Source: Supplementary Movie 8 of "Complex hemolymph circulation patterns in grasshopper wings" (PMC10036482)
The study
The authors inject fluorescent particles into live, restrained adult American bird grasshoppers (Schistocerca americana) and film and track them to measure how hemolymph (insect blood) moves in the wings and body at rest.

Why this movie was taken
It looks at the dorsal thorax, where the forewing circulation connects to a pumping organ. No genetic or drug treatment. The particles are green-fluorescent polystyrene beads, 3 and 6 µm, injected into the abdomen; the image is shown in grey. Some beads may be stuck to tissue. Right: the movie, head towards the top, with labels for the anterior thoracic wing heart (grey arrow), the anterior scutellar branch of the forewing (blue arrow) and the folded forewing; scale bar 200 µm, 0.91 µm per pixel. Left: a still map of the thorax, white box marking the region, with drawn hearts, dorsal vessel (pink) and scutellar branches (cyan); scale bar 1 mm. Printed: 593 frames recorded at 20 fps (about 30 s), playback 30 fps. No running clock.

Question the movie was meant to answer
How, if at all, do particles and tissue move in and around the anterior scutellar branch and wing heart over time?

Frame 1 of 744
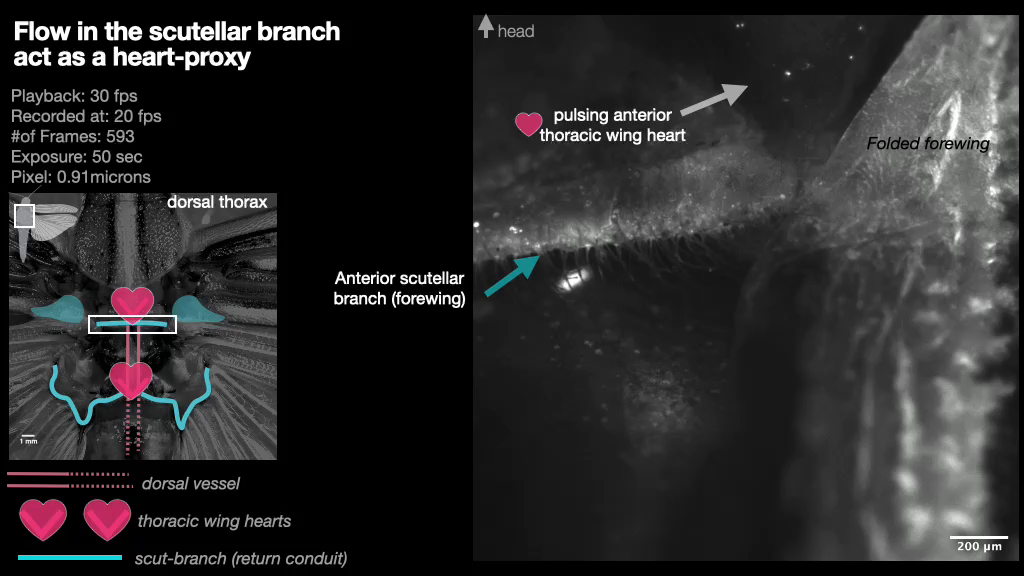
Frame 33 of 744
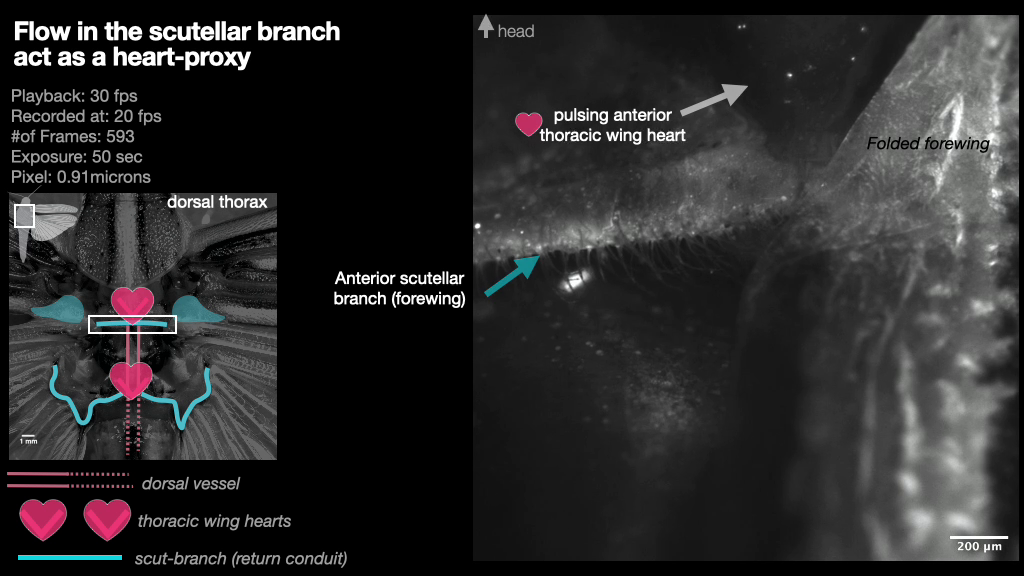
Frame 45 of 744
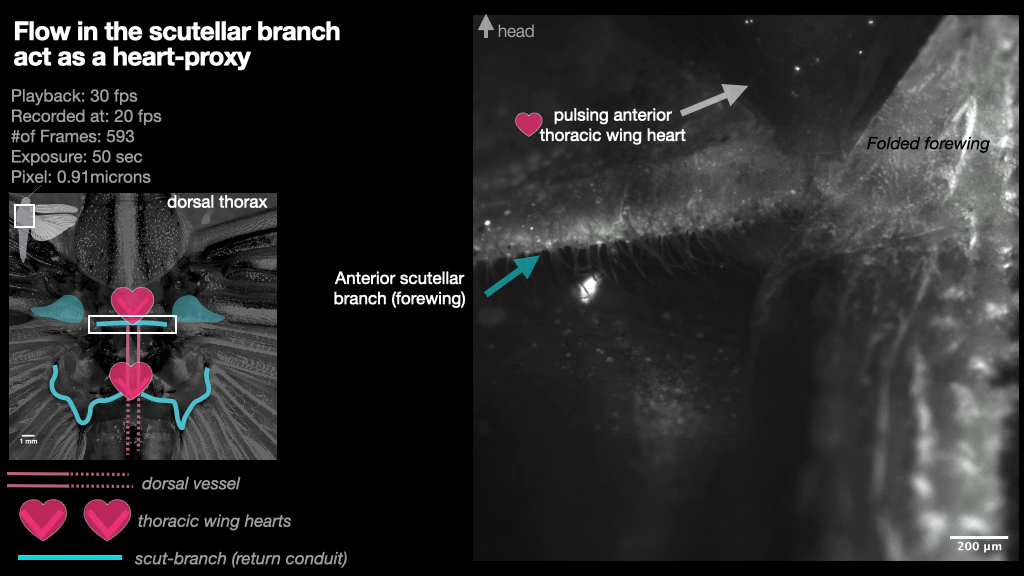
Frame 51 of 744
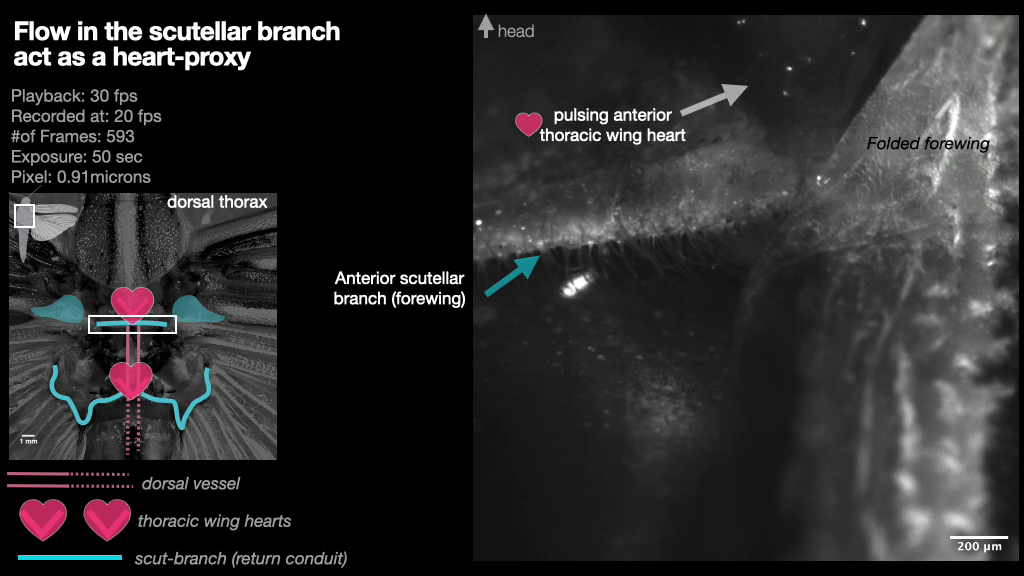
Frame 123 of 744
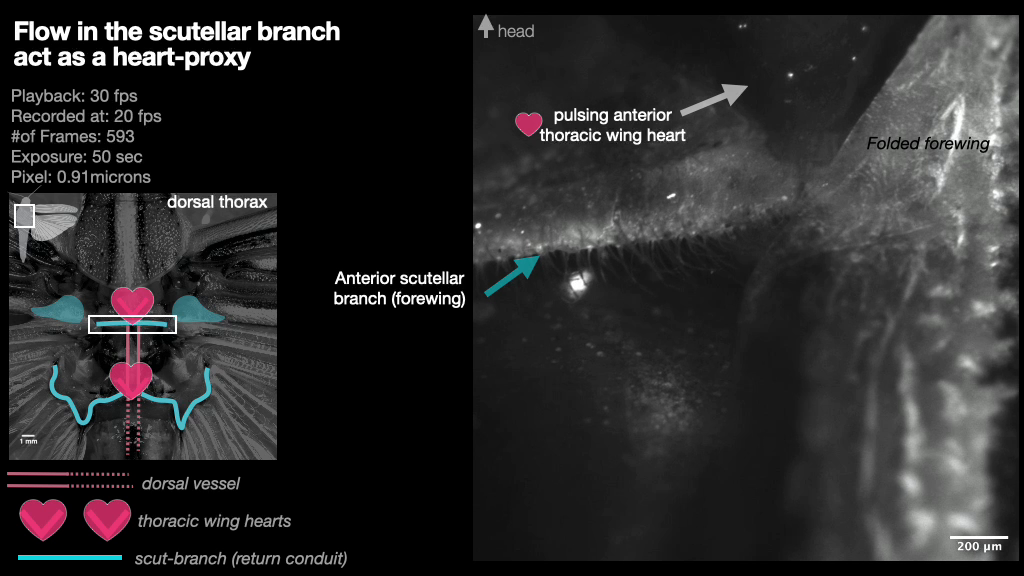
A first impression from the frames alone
Every visible bead run goes toward the folded forewing, although the branch is drawn as a return conduit from it. Seen: all six bead runs (frames 1-17, 105-129, 143-157, 183-187, 289-309, 445-493) travel toward the forewing margin. The largest group can be followed to the margin and a little beyond (frames 474, 483, 493), and none turns back. From background: this branch should carry hemolymph out of the forewing toward the heart. The labelled heart lies at the margin end of the branch. The map box is wide and short while the movie field is roughly square, so the box does not fix which side is midline. Inference: either the folded wing lies over the thorax and the beads are heading for the midline, or part of this branch carries blood away from the midline. The second reading would be new for this conduit.

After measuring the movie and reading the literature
Beads run to the midline, probably not wing
In one film of a grasshopper's back, all six groups of tracer beads run towards a folded wing that probably lies over the animal's midline, so the blood is most likely returning to the pump as expected rather than flowing backwards into the wing.

What was claimed. All beads in the anterior scutellar branch travel towards the folded forewing. As the branch is drawn as a return conduit, the reader asked whether the wing covers the midline or part of the branch carries blood outwards. The decisive test, one view with midline, hinge and heart, could not be run.

The motion is real. Kymographs show 6 of 6 runs going left to right and none returning. An automatic direction score had no power, so this rests on tracks. Beads creep at about 0.3 mm/s and step at about 3 mm/s, like the scutellar speeds in Fig. 5. Tissue twitches move at most 38 um; 2 of 6 runs overlap one, one follows one, and 3 are clear of them. One group of six can be followed to the notch by the wing edge; it stops about 100 um beyond and fades. It is not seen entering the wing.

Which end is the midline? Movie 7 shows the branch with wings spread. There beads step towards the midline on both sides, left beads rightwards and right beads leftwards, with small backward drifts on the left. This is a control for direction and supports the return role.

At the same scale, Movie 8's right end looks more like the midline than the hinge. The branch rises towards it, as Movie 7's left branch does; at Movie 7's right hinge it falls away. The pale band widens, and a tapered V stands in front, where the authors' heart arrow points. During twitches the wing sheet moves with the hind thorax, while the scutellum and V move together another way, which suits an overlying wing. In that reading Movie 8 shows the left branch emptying towards the heart.

Against this, the V also shifts sideways by about 9 px, which a midline structure should not do unless the body sways. Its right half is hidden, its brightness differs, and the wrinkled membrane seems to join the branch at a pinch, with a notch like that at Movie 7's right hinge. I give about 75% to ordinary return flow and 15% to outward flow.

The paper. Text, Figs 1b and 2b and the movie description state return to the midline heart. Fig. 5 has no direction, and Movie 8's map box spans both halves. Figs 3 and 4 were not opened; by caption they show wing flow. Searches gave no report of outward flow here.

Verdict. The observation is confirmed. Beads heading for the midline beneath a folded wing is the better supported reading, inferred and not shown.

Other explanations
1. Right end is the right-wing hinge and the branch carries blood outwards (about 17%). For: wrinkled membrane seems continuous with the branch at a pinch; a dark notch with an oblique wing edge also occurs at Movie 7's right hinge; sideways twitch of the V. Against: slope and band shape, heart label at this end, motion discontinuity, and opposite flow in Movie 7's right branch. Untested: no landmark pair.
2. Beads swept by tissue twitches (<2%). Against: runs of up to 700 um or more while tissue moves at most 38 um and comes back; 3 of 6 runs are clear of twitches.
3. Movie reversed in time (about 2%). After the fast step at frames 470-473 the beads slow gradually, as in Movie 7; not formally tested.
4. Flow in open hemocoel or a parallel space and not in the branch (about 4%); the lumen cannot be seen here.
Mirror or rotation of the display cannot change direction relative to wing or midline.

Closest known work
PMC10036482 (opened) is the nearest: same branch and species; states and draws return flow to the midline heart, and Movie 7 shows it when tracked here. Left over: only the orientation of Movie 8, which is a labelling question and not a new finding.
PMC6122984 (opened): Drosophila pupal wing hearts move injected beads through wing veins; it describes pumping into the veins, with nothing on a grasshopper scutellar branch in the passages read.
PMC2672055 (abstract opening only): bubble tracers in the heart of the same species, not the wing conduit.
PMC8444497 (abstract opening only): tidal, oscillatory flow in lepidopteran wing veins.
None of the openings returned by six searches mentions outward flow in a grasshopper scutellar branch; the searches cover titles and abstracts only.

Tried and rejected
A structure-tensor score of direction on the registered kymograph gave 185,713 rightward against 174,477 leftward, nearly no asymmetry. It is swamped by frame steps and static streaks and has no power, so direction rests on reading tracks and lane positions. Automatic blob detection also caught tissue during twitches, so only lane-consistent tracks were used. The first reading of the registration favoured the right hinge, because of the notch and oblique wing edge; same-scale comparison, slopes, V outline and optical flow turned it towards the midline. The margin trace is noisy and only its sign is used. Optical flow fails under the printed label (row y=130). Movie 7 bulk shifts (under 0.5 px at midline and hinge, 1.7 px at the right branch) were too small to compare twitches.

